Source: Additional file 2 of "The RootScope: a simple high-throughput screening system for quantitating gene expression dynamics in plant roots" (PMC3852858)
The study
The authors build an automated fluorescence microscope with a temperature-controlled chamber to film many living Arabidopsis seedling roots, and use it to measure responses to high temperature with a GFP reporter.

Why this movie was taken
It follows the reporter over time in a growing root of a young seedling (plants are generally 3 to 4 days old) given a one-hour heat shock at 37°C. The plants carry Hsp17.6p:GFP, in which the promoter of the small heat-shock protein gene Hsp17.6 drives GFP; brightness (greyscale) reports promoter activity, with a delay for GFP maturation. Single panel: one root, computationally straightened and aligned. One image every 4 min; the printed clock (h:min) runs from 00:00 to 11:28. Zero is probably the start of the heat shock, as in the paper's other experiments, but this is not stated for the movie. System resolution is about 2.4 µm; no scale bar. Whether contrast was adjusted between frames is not stated.

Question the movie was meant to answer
Where along the growing root is the epidermal reporter signal after a heat shock, and does its position change over time?

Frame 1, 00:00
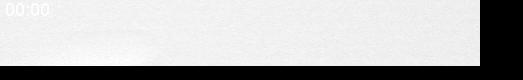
An Arabidopsis root grows from its tip: the meristem makes new cells, these elongate severalfold just behind it, and then they mature and stop moving relative to the older root, while the tip pushes onward. The epidermis wraps all three zones, so position along the root also records a cell's age. In plants generally, heat unfolds proteins and thereby frees heat-shock factors, which bind heat-shock elements in promoters such as that of Hsp17.6. The small chaperone it encodes holds unfolding proteins in a state from which other chaperones can refold them. Here that promoter drives GFP, so the experiment asks which epidermal cells switch on after an hour at 37°C, and whether the responding zone stays with the tip or is left behind as the root grows. Stable GFP could outlast transcription, so later brightness may partly be a record of earlier activity.

At the start, the root is only a faint taper, probably the tip, a few per cent brighter than its surroundings; no epidermal files can be made out. The near-uniform brightness comes from display scaling of a dim image, and should not be read as root-wide expression. This fits a promoter that is nearly silent without heat, with the faint glow due to autofluorescence or a trace of reporter.

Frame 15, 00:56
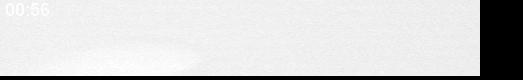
The root is growing through this first hour while its heat-shock reporter stays near background. The faint taper, most likely the root tip, advances steadily by a little under one root width while the borders of the field ahead of and behind it stay put, so this is real extension. Cells leaving the division zone and elongating behind the tip would push it forward this way.

The glow is scarcely clearer now, and too weak to show that the Hsp17.6 promoter has switched on. It could be autofluorescence or a little early GFP, and no epidermal files or responding zone can be resolved. If zero is the start of the heat, the hour at 37°C is nearly over, and heating has not yet stopped elongation. In plants generally, heat-shock genes are transcribed within minutes, so the promoter may already be active here, with GFP still being translated, folded and matured into its fluorescent form.

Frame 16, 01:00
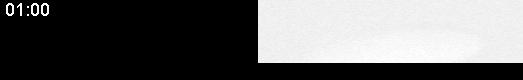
The root has made no visible biological step in these four minutes. The faint tapered tip lands far along the panel, by more than the length of its own glow, but the borders of the imaged field have shifted too, so this is a re-alignment and not growth. Arabidopsis roots generally extend by a few hundred micrometres an hour at most, so elongating cells would push the tip only slightly in this time. The first hour's advance is not undone by this: until now the field stayed fixed along the root's axis, so that earlier movement was growth.

The Hsp17.6 reporter remains near background, with no epidermal zone standing out. If zero is the start of heating, as in later work with this reporter on the same instrument (PMC9012957), the 37°C hour is ending about now. In other work, chaperones rebind heat-shock factors as unfolded protein is cleared, shutting the promoter down. Transcripts already made could still be translated, and their GFP mature, so any signal would probably rise during recovery.

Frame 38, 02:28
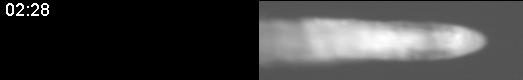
The root's cells are now accumulating GFP from the Hsp17.6 promoter. The first clear rise comes at about 01:12-01:16, and by 02:28 the growth zone outshines its surroundings by more than their own brightness. The darkening background is display rescaling to this brightening signal, so grey levels cannot be compared directly across time. If heating began at zero, nearly all of this rise comes during recovery, as expected if transcripts made in the heat are still being translated and their GFP is maturing.

The response is uneven. The extreme tip, probably root cap, stands out first; a second bright region then develops farther back, probably toward the elongation zone. The dim gap between them, likely meristem, partly fills by 02:28, while its outer flanks stay patchy. Those cells may respond later or less, or dilute GFP by dividing. Older tissue brightens too, but is dimmer beyond a fairly sharp edge.

Growth has slowed sharply. Older tissue recedes from the tip at only about a fifth of the first hour's pace from about 01:30, and the edge keeps almost the same distance. Elongation was therefore checked after the presumed heating and not during it, though the cause is not shown.

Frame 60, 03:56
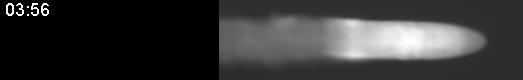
Elongation behind the tip is now recovering from its slowdown, while GFP keeps building up. With the tip held in register, the old boundary between bright and dim tissue recedes from it slowly at first, then roughly twice as fast from about 03:00. The field border recedes similarly, as expected if the tip is growing through a fixed view.

Measured against the surroundings, reporter signal across the growth zone more than doubles, but not equally. The band just ahead of the old boundary brightens until about 03:10, then loses roughly a fifth while lengthening by more than half. A new sharp edge forms at its tipward end and recedes only slightly. The band's cells are probably elongating and diluting GFP; falling promoter activity or turnover could add to this. Bright flanks at the new edge suggest strong signal in the outer layer, probably the epidermis.

The meristem's dim gap gains about fourfold and overtakes the extreme tip, and its patchy flanks fill in. This suggests later GFP accumulation there and weakens dilution by division as the main cause. The extreme tip, probably root cap, looks dimmer only by comparison: its own signal nearly doubles before levelling off.

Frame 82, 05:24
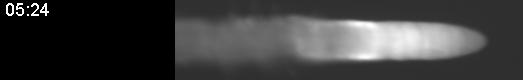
The root reaches its strongest reporter signal in this interval and then begins to dim. Against the surroundings, GFP across the growth zone peaks at about 04:40-04:48 and is down by roughly an eighth by 05:24. If heating ended at 01:00, that timing matches the 220 ± 36 minutes reported for this reporter in other roots (PMC9012957). Synthesis is probably no longer outpacing loss and dilution.

Growth appears to pause and then rush: with the tip in register, mature tissue recedes by about one root width, slowly until roughly 04:48, then several times faster. Averaged over both phases, the pace is close to that before. The sharp edge that formed by 03:56 recedes less than mature tissue, and the dim band tipward of it lengthens, so cells there are elongating and diluting GFP.

Between 04:28 and 04:32 the strongest flank signal, probably epidermal, switches tipward, and this region brightens by about a quarter in one four-minute step. That is opposite to tissue flow and faster than GFP should accumulate. Older tissue blurs at the same moment and regains its detail by about 05:20, so a change in focus, or a root tilting in depth, probably explains most of the switch. Tilting would also foreshorten the root and mimic a pause. The flanks persist as the bright band across the root fades by 05:24.

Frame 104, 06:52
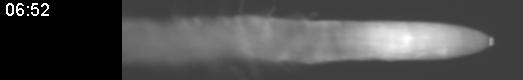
The root is now growing at a fairly steady pace, carrying the flank cells that carried strong reporter signal out of the tip region. Relative to the tip, mature tissue recedes by slightly more than one root width, with a brief slowing near 06:30. The sharp edge at the rear of the reporter domain now nearly keeps pace with it, so cells there have probably stopped elongating; fine root hairs near this edge fit that maturation.

The bright flanks, probably epidermis, also drift back with the tissue while thinning and fading, the lower first and the upper almost gone by 06:36. Unlike their earlier tipward switch, this looks like one cohort being displaced. Elongation probably dilutes its GFP, with turnover or changing focus also possible.

The strongest signal stays in the distal meristem region, at a nearly constant distance from the tip, and now grades into older tissue without a sharp edge. It looks steady only because the display rescales: against the surroundings, meristem signal falls by about 30%. Cells are leaving this zone and those remaining grow and divide, so GFP is being lost or diluted faster than any new synthesis replaces it; whether the promoter is still active is not shown. The speck appearing at the tip from 06:24 could be a shed root-cap cell or debris.

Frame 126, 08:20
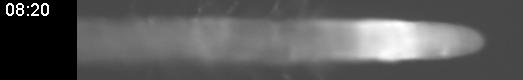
The root's advance appears to stop nearly completely between about 07:36 and 08:08, then picks up. Measured from the tip, mature tissue recedes until 07:36, barely moves, and recedes again by 08:20. Whether elongation itself stopped is uncertain.

During the stall the reporter pattern shifts toward the tip. Bright flanks, probably epidermal, appear at the rear of the bright zone at 07:36; by 07:52 strong signal lies farther tipward, and it then widens into a sharp-edged band across the root. The band gains more than half above the declining trend within about half an hour, while mature tissue dims by about a tenth and the texture of the recently matured tissue blurs strongly. Markings through the growth zone also slide slightly tipward, as if the zone had shortened. Walled, growing cells would hardly shorten, so the simplest reading is that the root is tilting or its focus is changing: a tilted root looks shorter, seems to stall, and packs more GFP into each point of the image. Renewed Hsp17.6 promoter activity or late GFP accumulation in younger cells could add to it, but is not needed.

The switch near 04:30 showed the same trio of stall, blur and tipward brightening, which strengthens a shared optical or mechanical cause. As the advance picks up, the band drifts back less than mature tissue, as expected if cells behind it are elongating.

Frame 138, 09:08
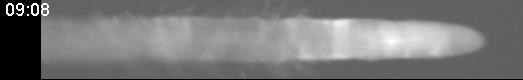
The root returns to its earlier reporter pattern as its tip advances unusually fast, then slows after about 08:44. Measured from the tip, mature tissue recedes by nearly one root width overall. Until 08:44 it moves at about twice the usual pace, which makes up for the stall: averaged over stall and rush together, the advance is the same as in the preceding hours. Older tissue regains sharp detail at the same time. The root has therefore probably tilted back into the plane of view and may never have stopped elongating.

The strong band, probably epidermal, shrinks to about a third of its length because its tipward edge moves back faster than the mature tissue, and the extra brightness is gone by about 08:48. GFP elsewhere has been halving only every two hours or so, so turnover or dilution could not remove it in this time; loss of the tilt or focus change explains it better. From 08:36 a bright spot and axial streak, probably inner tissue, appear in the distal meristem region, again fitting a changed focal plane. Tissue between the band and mature root still moves at graded speeds, so cells there are elongating.

Beneath this excursion the reporter keeps fading: by 09:08 the meristem signal is about 40% below its level before the stall, although rescaling makes it look brighter. The later slowing brings no new tipward band so far, so slow growth alone does not produce one.

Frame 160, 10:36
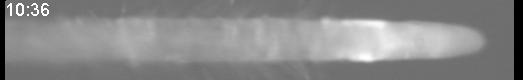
The reporter peak shifts tipward once more, modestly, while the root keeps growing at a somewhat reduced pace. Measured from the tip, mature tissue recedes steadily by a little under one root width, slowest around 10:24-10:36. The old band drifts back less and fades, as expected if cells behind it are still elongating and diluting their GFP. Meristem signal falls by about 30% against the surroundings, so the overall response continues to decay.

From about 10:20, new bright flanks, probably epidermal, appear tipward of the band's remnant and extend farther tipward by 10:36, against the tissue flow. Different, younger cells therefore look brightest. Signal there rises by about a quarter above the falling trend, so rescaling alone cannot explain it. The inner spot and streak fade at the same time, suggesting that focus has moved outward or the root has rolled or tilted. Unlike the two earlier switches, older tissue does not visibly blur, so the optical explanation is less secure here, and renewed promoter activity or late GFP accumulation remains possible.

This is the third tipward switch, each about three hours apart and each accompanied by a slower apparent advance. A repeating movement of the root tip could link them, but the movie does not show depth.

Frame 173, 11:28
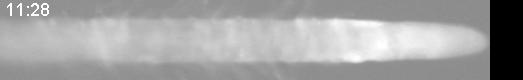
The root is growing steadily, with elongation confined to a short stretch just behind its brightest cells. Measured from the tip, mature tissue recedes by a little over half a root width. The notch at the rear of the reporter domain keeps pace with it, so cells there have apparently stopped elongating. The lower bright flank drifts back only about half as far, and the distance from flank to notch grows by roughly a third, placing expansion between them.

The tipward shift continues until 10:44, when a bright band crosses the root, probably in epidermis. Its front holds until about 11:04, then drifts back and softens, and by about 11:12 its extra brightness has gone, as happened with the earlier bands. The whole growth zone meanwhile dims by about a third against the surroundings, meristem included, although display rescaling makes the meristem look brighter. Dilution by growth, GFP turnover and falling promoter activity could all contribute.

Some ten hours after the presumed heating, signal is roughly a sixth of its peak but still far above its starting level. The brightest cells still sit near the meristem–elongation boundary. Older bright cells have been left behind as younger ones took their place, but the sudden tipward jumps in the peak are probably at least partly optical, and whether any transcription continues remains unresolved.

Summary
Heat unfolds proteins, and heat-shock factors then activate genes such as Hsp17.6, whose chaperone protects those proteins. Root growth meanwhile carries cells from the meristem through elongation into mature tissue. If heating began at zero, this root kept extending through the hour at 37°C, by a little under one root width, with no clear reporter rise. GFP rose from about 01:12, in tip and young tissue, as growth fell to about a fifth; growth recovered from about 02:30-03:00. Measured against the surroundings, signal peaked near 04:40, matching 220 ± 36 minutes after heat for this reporter elsewhere (PMC9012957), then halved about every two and a half hours to roughly a sixth of peak by 11:28. Elongating cells drifted back and faded, probably diluting their GFP. Near 04:30, 07:40 and 10:20 the peak jumped tipward for up to about an hour; the first two jumps came with blurred older tissue and an apparent stall followed by a compensating rush, so a tilting root or changing focus probably explains much of them.

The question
The movie answers partly. By 02:28, signal spans the tip, meristem and young tissue behind it, ending at a fairly sharp edge; the dim meristem then fills in. At the peak and afterwards, the strongest signal lies in the meristem and near the meristem–elongation boundary, often as flanks that are probably epidermal. Relative to the tip this zone stays roughly in place for the whole movie, while individual bright cohorts are left behind and fade. The abrupt tipward shifts are not good evidence of new promoter activity. Epidermis is not resolved from inner tissue, and stable GFP blurs the timing of transcription. There is one root and no unheated control; the companion 37°C root shows a similar rise, filling of the gap and decline.

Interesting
First, the peak jumped tipward three times, about three hours apart, and each excess faded within roughly an hour although GFP otherwise halves over about two and a half hours. In the first, a quarter of extra brightness appeared in four minutes. The tip probably tilts or rolls in depth, as a nutating root would. Confidence is fairly high that the first two are largely optical, low for the third; imaging in depth with a constant reference fluorophore would test it.

Second, the apparent growth stop at 07:36–08:08 was followed by about twice the usual speed, leaving the average unchanged. The companion root also slowed and then sped up near 09:00, with a brief brightening. Foreshortening is more likely than delayed stress; tracking roots from the side would separate these. The slowdown after the presumed heating, about 01:30–02:30, had no such compensating rush and is probably real.

Third, a meristem gap and patchy flanks filled in later than neighbouring tissue, and the gap then overtook the root cap. Those cells may respond, or make GFP, more slowly. Confidence is good for the pattern, seen in both 37°C roots, and low for its cause. Counting Hsp17.6 transcripts in individual cells through recovery, alongside a heat-independent GFP reporter, would distinguish late transcription from slow GFP accumulation.

